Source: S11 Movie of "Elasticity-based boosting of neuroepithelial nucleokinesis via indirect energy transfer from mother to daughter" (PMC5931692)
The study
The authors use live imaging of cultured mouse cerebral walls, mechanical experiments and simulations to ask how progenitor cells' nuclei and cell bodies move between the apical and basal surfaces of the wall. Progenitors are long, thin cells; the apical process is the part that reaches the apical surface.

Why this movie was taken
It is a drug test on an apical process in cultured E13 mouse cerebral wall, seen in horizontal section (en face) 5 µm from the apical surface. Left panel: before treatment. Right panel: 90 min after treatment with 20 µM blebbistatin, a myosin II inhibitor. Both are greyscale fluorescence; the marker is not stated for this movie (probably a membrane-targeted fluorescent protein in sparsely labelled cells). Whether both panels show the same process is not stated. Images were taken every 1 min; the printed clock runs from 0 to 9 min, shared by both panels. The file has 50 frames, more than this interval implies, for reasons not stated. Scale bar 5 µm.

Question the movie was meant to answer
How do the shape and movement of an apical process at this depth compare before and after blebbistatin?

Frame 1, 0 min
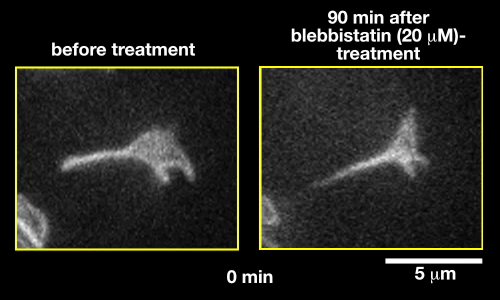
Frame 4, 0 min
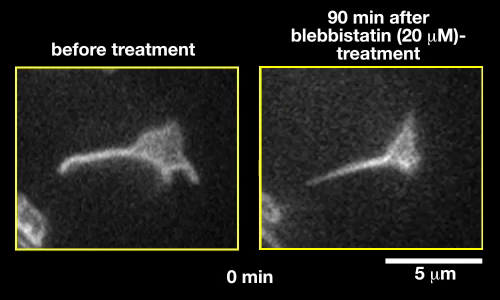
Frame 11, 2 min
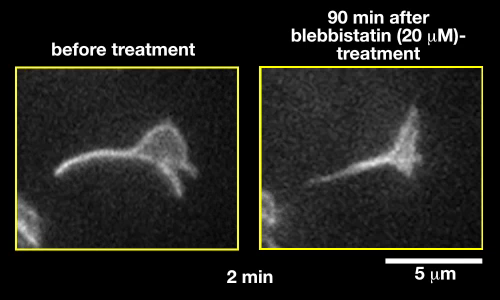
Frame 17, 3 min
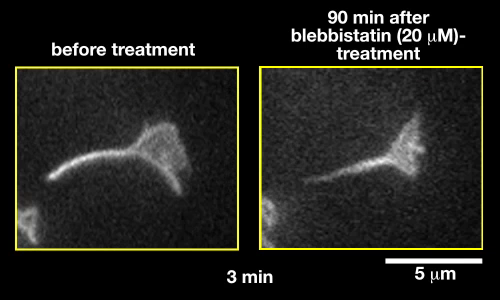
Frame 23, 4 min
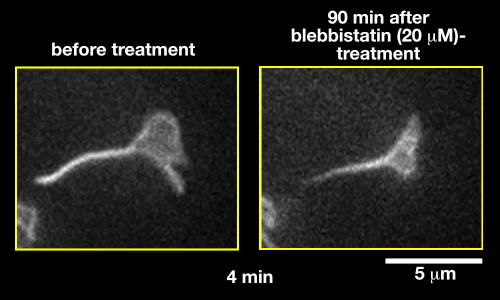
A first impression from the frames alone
The wrapping arc forms during the first one to two clock minutes, as if an unlabelled neighbour were rounding up or moving in. Frames: in frames 1-5 the arm is nearly straight with a hooked tip and the inner prong is short and blunt. By frames 8-11 the arm, core base and prong share one smooth concave edge, which lasts to the end. Known: progenitors enter mitosis near the apical surface and round up, so a plane 5 µm deep can cut a rounded cell body. Inference: the arm and prong may be moulded around a neighbour that is rounding or arriving, so the process would act as a compliant wrapper. The notes fit the arc to a circle but treat it as static; its onset would date the neighbour's change. Intrinsic bending, or two sheets growing along an existing boundary, could also produce it.

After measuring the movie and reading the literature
A brain-cell process bends slightly as a prong grows
In one untreated brain progenitor process, the curved hollow is partly there from the first frame; over the next two minutes the arm bends slightly more and a short prong grows about one micrometre, and nothing in the movie shows whether a hidden neighbour caused it.

The deciding test cannot be run here: the body supposed to fill the hollow is unlabelled, and none of five other movies opened follows a sparsely labelled process beside a cell seen rounding up. Everything below concerns one process in one movie.

Cortical progenitors' apical processes put out sheet-like protrusions just under the ventricular surface, among cells that round up to divide. The first reader saw a smooth hollow form in the first two clock minutes and suspected a neighbour rounding or arriving.

Two changes are real. The inner prong, still through frame 7, lengthens about 0.95 µm by frames 9-10. The long arm also bends a little more: curvature away from the prong rises from 0.115-0.128 per µm in frames 1-7 to 0.153 in frames 8-11. Frames 8-11 exceed every frame of 3-7 in four of four frames at two thresholds, but in only one of four at the third. The bend falls back by frames 12-35. The paper's own strip of this arm shows it nearly straight at 0 min and bent a minute later.

The stronger statement, that an arc arises from a straight edge, is not supported, because the arm is already curved in frames 1-7. My first submission went too far the other way. A circle fits the whole edge from frame 1, but a synthetic straight arm with a hook and blunt prong is fitted almost as well, so that fit cannot show that the full arc was already there. Free-fit radius also falls slightly as the prong grows, while wider fixed spans, which include the prong base, flatten.

The cause is untested. For a neighbour's change, a second labelled profile retreats from the hollow by about 0.4 µm by frame 11 and 0.6 µm by frame 22. Against it, that profile is cut by the box, reshapes itself, does not curve around the hollow and moves gradually while the prong steps. The process base does not move. Part of the prong's growth may be a sheet coming into focus.

Ordinary protrusion motility in a crowded space explains what is seen with least added. A round soma already in place is plausible: one mitotic cell in S8 has a similar radius, and processes hug round cells in Fig 3F, Fig 3J and S9. The paper reports these motile protrusions and proposes that rounding cells push on processes. The nearest other papers opened describe subapical protrusions in chick and suggest that filopodia in mouse spinal cord bend when obstructed by neighbouring cells.

Imaging all membranes with chromatin would settle it.

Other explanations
1. A neighbour rounds up or arrives (about 18%). For: arm curvature rises at frames 8-11. The lower-left labelled profile's nearest edge retreats from 3.31 µm (frame 1) to 3.71 (frame 11) and 3.95 (frame 22) from the fitted centre. A circle that includes it grows from 3.5 to 4.0 and then about 4.6 µm. Against: that is one profile, cut by the image box, shrinking and facing the hollow with a convex or straight edge. The retreat starts at frame 1 and is gradual, while the prong steps after frame 7. The arm bend partly reverses and the base is still.

2. Intrinsic bending of the arm (about 14%). For: curvature goes up, down and up again. It is not cleanly separable from the leading explanation.

3. Focus or tilt change as the sole cause (about 8%). For: haze below the prong in frames 3-7. Against: steady peak brightness in frames 1-13. No z-stack, so untestable.

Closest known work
PMC5931692 (source; opened): same dynamic protrusions, same field in S2J, processes around M-phase cells. Differs: no curvature time course or neighbour.

PMC11789279 (mouse spinal cord; passages read): protrusions extend and retract over minutes, and the authors suggest filopodia bend as they lengthen when obstructed by neighbouring cells. Same: a bending, growing protrusion in packed neuroepithelium. Differs: filopodia along the whole cell, not subapical sheets.

PMC8995095 (chick; passages read): dynamic subapical lateral lamellipodia-like protrusions, stated to be very similar to those in the mouse cortex. Differs: about cell-cell contacts.

PMC7132200 and PMC10570144: search openings only.

Left as new: only a curvature and prong time course for one process, which is too little to count as a finding.

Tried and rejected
Whole-edge circle as proof of a pre-existing arc: withdrawn, because it fails a synthetic control.
Fixed spans reaching x 140-146: contaminated by the prong base.
Whole-field drift: rejected.
Repeated frames: rejected.
Neighbour outline by raised contrast: none seen, and no positive control for seeing one.
Blebbistatin panel as arc control: not usable, 90 min later and the edge finder merged different features.
Automatic arm-end angle on the circle: not usable, it caught the lower-left profile until frame 29.
Two first scripts failed.

